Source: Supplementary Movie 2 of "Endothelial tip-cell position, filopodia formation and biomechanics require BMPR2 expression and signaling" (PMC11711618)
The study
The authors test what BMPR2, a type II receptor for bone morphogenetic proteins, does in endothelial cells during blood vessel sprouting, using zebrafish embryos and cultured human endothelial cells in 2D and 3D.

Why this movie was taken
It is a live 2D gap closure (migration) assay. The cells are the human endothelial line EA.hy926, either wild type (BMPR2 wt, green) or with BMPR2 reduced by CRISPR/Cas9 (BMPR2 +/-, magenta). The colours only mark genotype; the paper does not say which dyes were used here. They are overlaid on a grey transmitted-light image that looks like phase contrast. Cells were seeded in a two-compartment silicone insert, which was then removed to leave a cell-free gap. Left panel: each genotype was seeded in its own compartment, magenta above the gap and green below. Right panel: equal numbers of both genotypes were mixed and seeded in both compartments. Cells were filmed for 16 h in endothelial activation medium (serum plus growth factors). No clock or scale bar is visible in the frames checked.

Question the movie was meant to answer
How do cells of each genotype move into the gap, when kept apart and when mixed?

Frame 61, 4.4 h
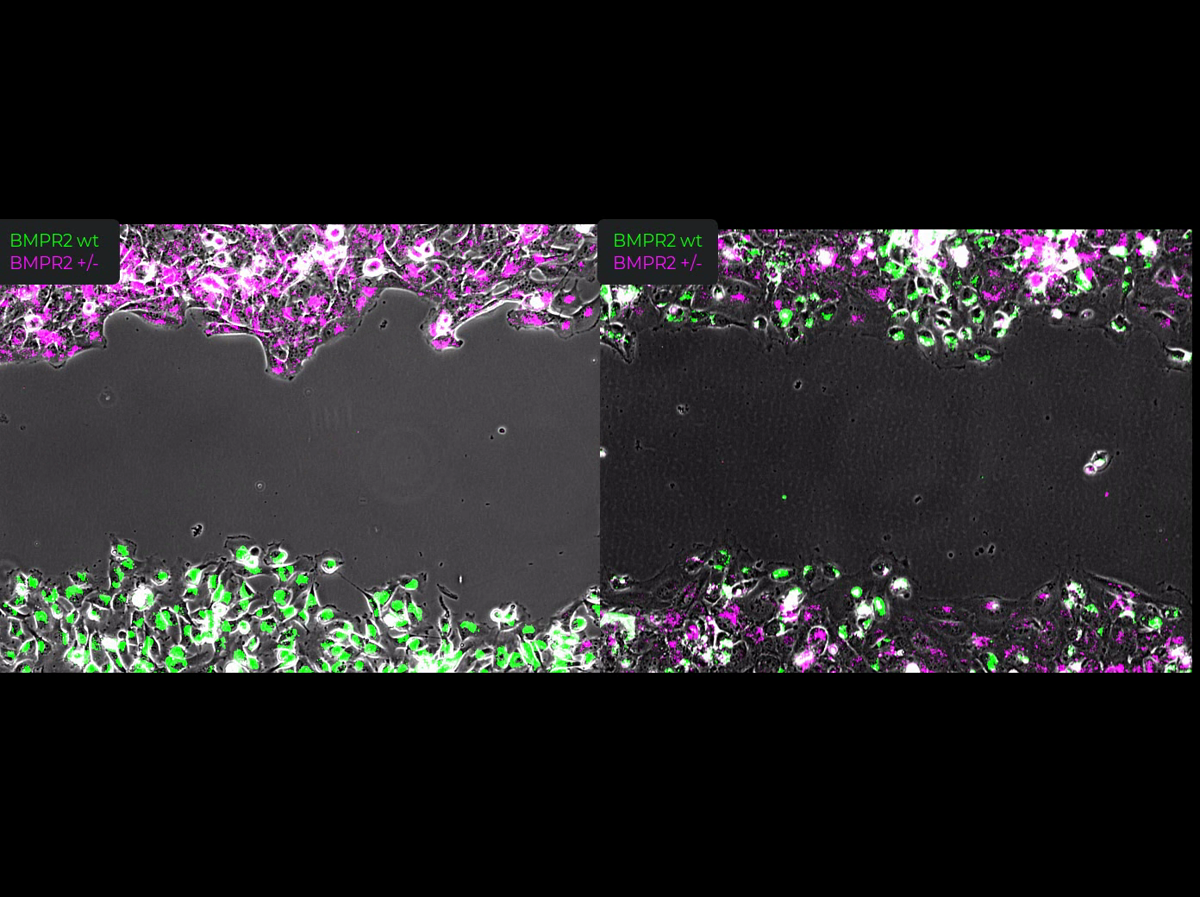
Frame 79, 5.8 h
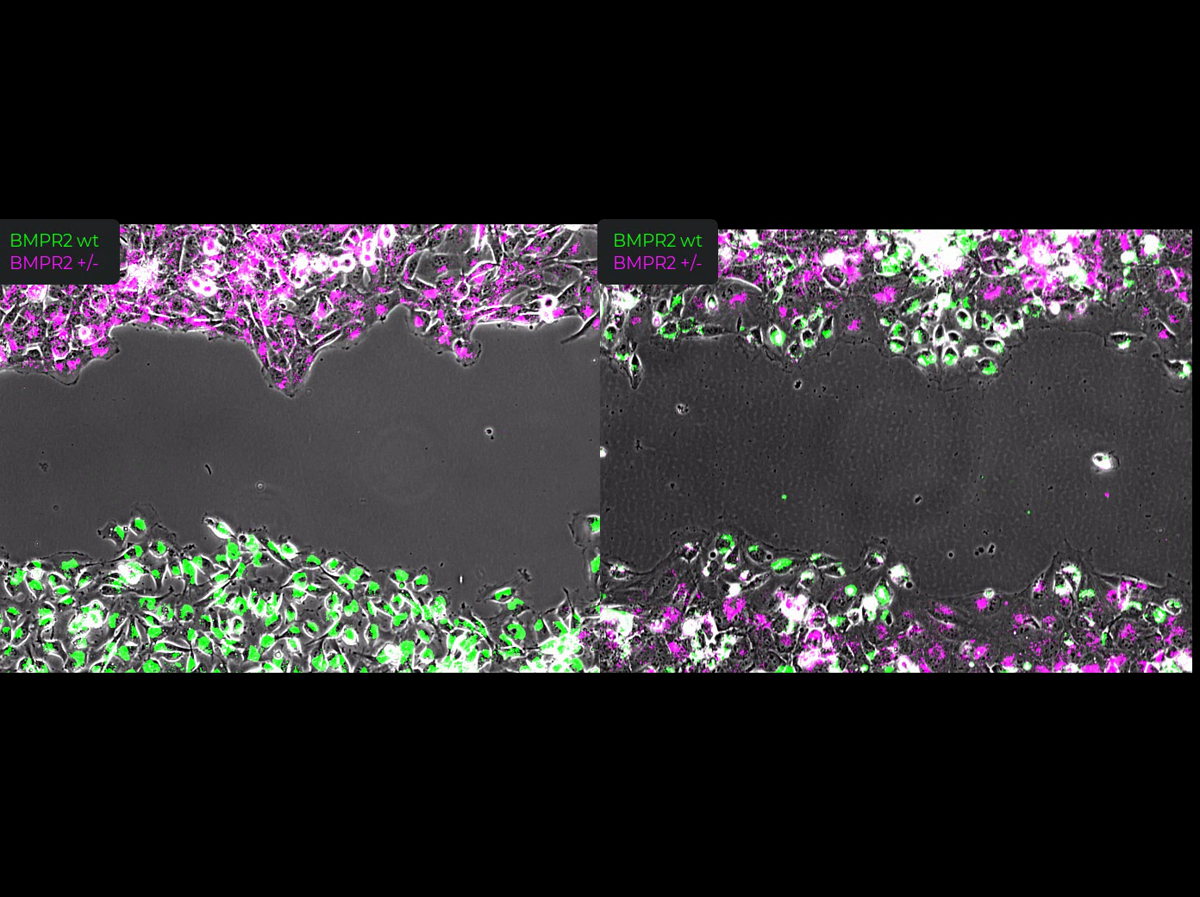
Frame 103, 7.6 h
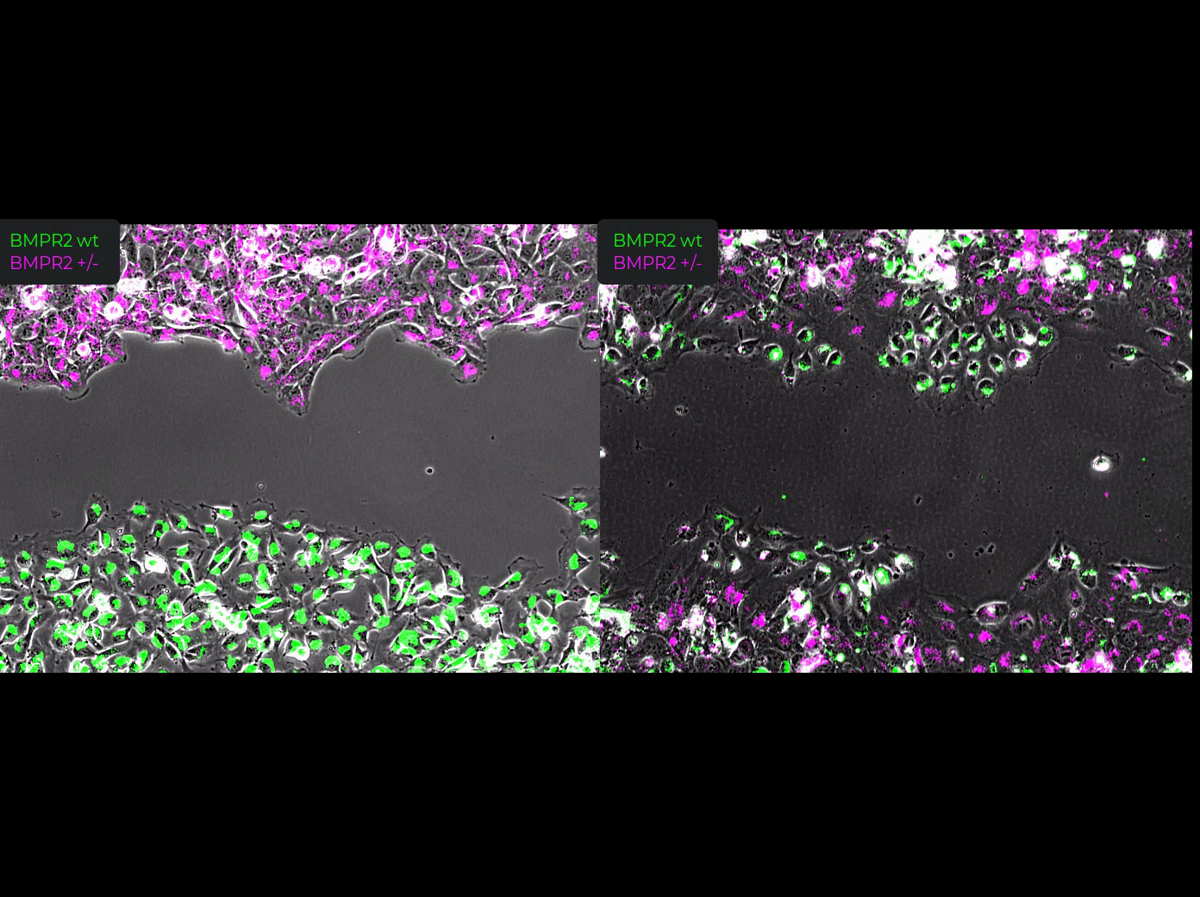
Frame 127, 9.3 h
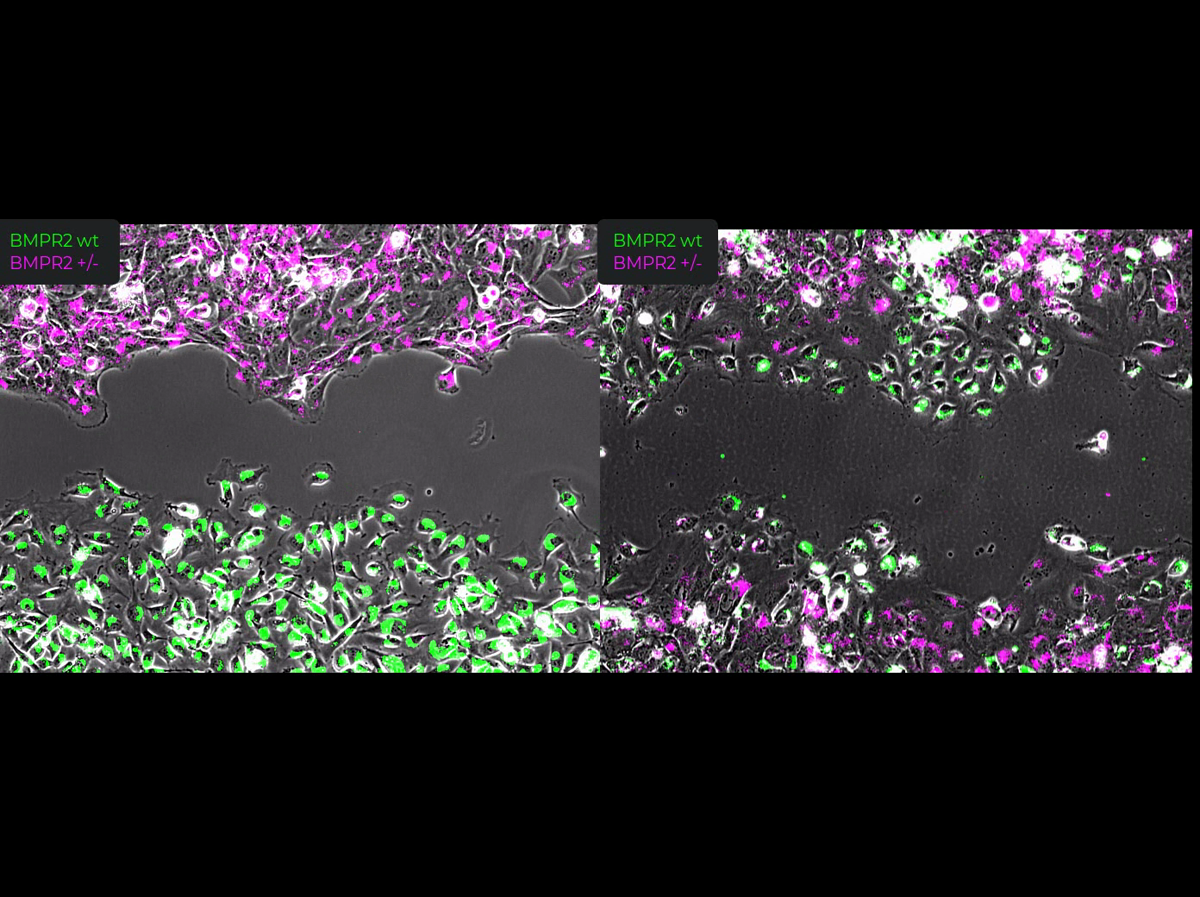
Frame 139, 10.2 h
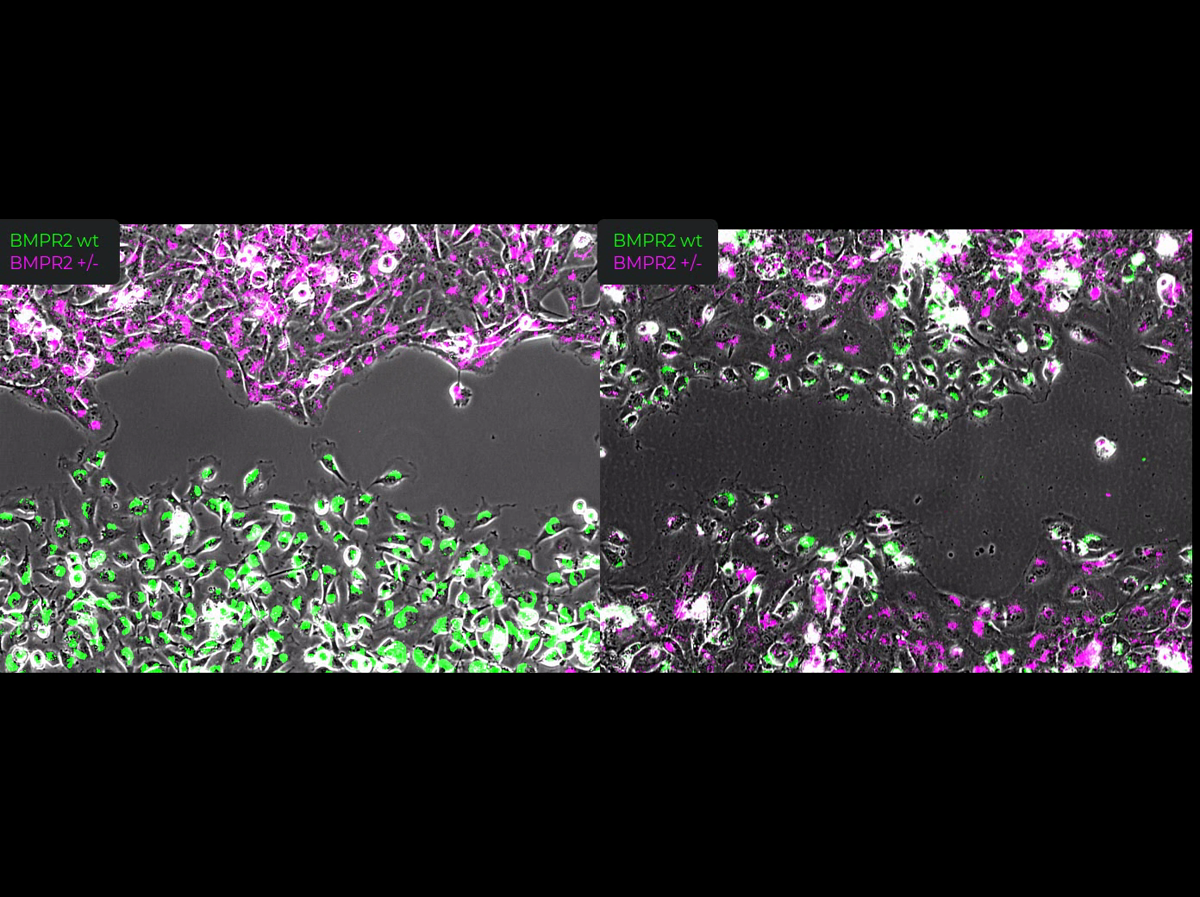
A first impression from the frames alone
BMPR2 +/- cells line smooth concave arcs in both cultures, while facing wild-type edges ruffle. Seen: separate BMPR2 +/- bays round into smooth arches lined by elongated, phase-bright cells. The arch over the last central pocket is still smooth at 15.0-16.0 h, while wild-type lamellipodia enter from below. The lagging BMPR2 +/- bay in the mixed dish has a similar rim. Known: supracellular actomyosin cables can give concave edges, and earlier BMPR2-mutant EA.hy926 clones were more contractile [PMC6927666]. Inference: reduced BMPR2 may shift edge cells from protrusion toward shared line tension. The same edge type in two dishes argues against a purely seeding-related shape, but force and actin are not shown.

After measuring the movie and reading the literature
Low-BMPR2 vessel cells form smooth arched edges
In the one filmed gap where it could be measured, the free edge of vessel-lining cells with reduced BMPR2 became smoother over several hours and three dents rounded into arches, while the facing normal edge stayed ragged; why this happens was not tested.

What could not be tested comes first. No actin, myosin, force, drug or rescue is shown, there is one field, and genotype is confounded with colour and compartment. The claim that the same edge occurs in both cultures rests on one mixed-dish bay seen by eye: its rim is thin and dark, unlike the bright stretched rim cells of the separate dish, and my tracing there failed.

In the separate culture the shape difference is real. The film holds about 33 distinct, serially dependent time points. The two facing edges began equally rough (1.75 vs 1.72 px); the BMPR2 +/- edge then smoothed and was smoother in 35 of 37 samples. Smoothness could simply follow from being a bay, so I compared inward-curved segments alone: at 7-13 h roughness was 1.40 px in +/- and 1.99 px in wild type, and +/- was smoother in 24 of 25 samples. Three of three measured bays were near-circular at about 9 h. Label-spot counts behind the edges were similar.

Several measurements limit the arc story. Flat and outward-curved +/- edges were smoother too, which plain loss of protrusions explains. Generic edge windows did not separate genotypes, and circle fits worsened by frame 166. Bays were not reliably slower than headlands: about 40, 85 and 28 px against 60 and 74. The bright rim was there from the first hours, and bay position follows notches present at time zero. The last arch becomes a border against wild-type cells filling the pocket.

The source paper supplies most of the biology: fewer filopodia, broader junctions, and phosphorylated myosin with actin on the very rim, including on a concave edge, linked in its Discussion to membrane tension. Fig. 2a outlines scalloped and straight +/- rims at 16 h. In the passages read it does not measure edge shape over time. Greater contractility in BMPR2-deficient cells and actin cables at concave epithelial edges are known.

My reading, as inference: reduced protrusion, probably helped by rim contractility (0.55), lets existing dents relax into arches; a true multicellular cable is unproven (0.2). The other movies opened contain no 2D +/- gap edge. The deciding test is both genotypes released from identical scalloped templates, with actin and myosin imaging, rim cutting, ROCK inhibition and BMPR2 re-expression. This is a modest new case of a known kind.

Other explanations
(a) Loss of filopodia/lamellipodia alone, with passive rounding of dents: for, smoothing on all curvature classes and the Fig. 1e deficit; against, elongated bright rim cells and near-circular bays at frame 124. 0.55 as main driver; it overlaps with the best explanation and cannot be separated from it here.
(b) Seeding shape or density: the +/- margin was notched at 0 h, which sets where the bays are. It does not explain smoothing, since early roughness was equal, wild-type concave segments stayed rough, and spot counts were similar, though these counts are crude. 0.8 for position, 0.2 for smoothness.
(c) Ordinary response to concave edges in any sheet, known in MDCK: matched wild-type concave segments did not smooth; 0.2 as sufficient.
(d) Clone, dye, colour or top/bottom compartment effect: fully confounded with genotype in this single field. Fig. 2a and the siRNA HUVEC filopodia loss weaken it; 0.2.
(e) Segmentation or halo artefact: a bright halo could smooth the traced line, but arcs are visible by eye and early roughness was equal despite the halo difference; 0.1.

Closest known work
Nearest, opened: PMC11711618 (source): same cells and assay, with rim actomyosin, filopodia loss, slow closure and drawn scalloped edges. Left as new: only the time course and curvature-matched measurement of edge smoothness, and circle fits to 3 bays, in one field.
PMC6927666 (opened at keyword passages): BMPR2-deficient ECs have more phosphorylated MLC and cofilin, stress fibres and contractility; no gap-edge shape in passages read.
PMC10482382 (opened at passages): MDCK colonies form actin cables at concave and focal adhesions at convex edges; no BMPR2.
PMC3688894 (opened at passages): TEM4 loss in HUVECs impairs migration persistence through excess actomyosin contractility, rescued by ROCK inhibition; no arcs in passages read.
Abstracts only: PMC12527913 and PMC4510701 (purse-string at concave edges, gap geometry); PMC4776176 (endothelial leader cells, peripheral actin cables).

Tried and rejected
Minimal-path tracing in the mixed dish did not follow the edge; its values, which showed no +/- smoothing, are discarded. Thresholding the mixed panel missed thin lamellae. Parabola fits over generic windows did not separate genotypes. My earlier wording that bays advance more slowly than headlands is withdrawn: one bay moved about 85 px, more than either headland. Bright halo as evidence of tension is rejected because it is present from 0-2 h. Ruffling rate is not measurable at ~0.43 h per image. Roughness after about frame 178 is unreliable because the sheets merge. Pixel size was not established, so no micrometre values are given.

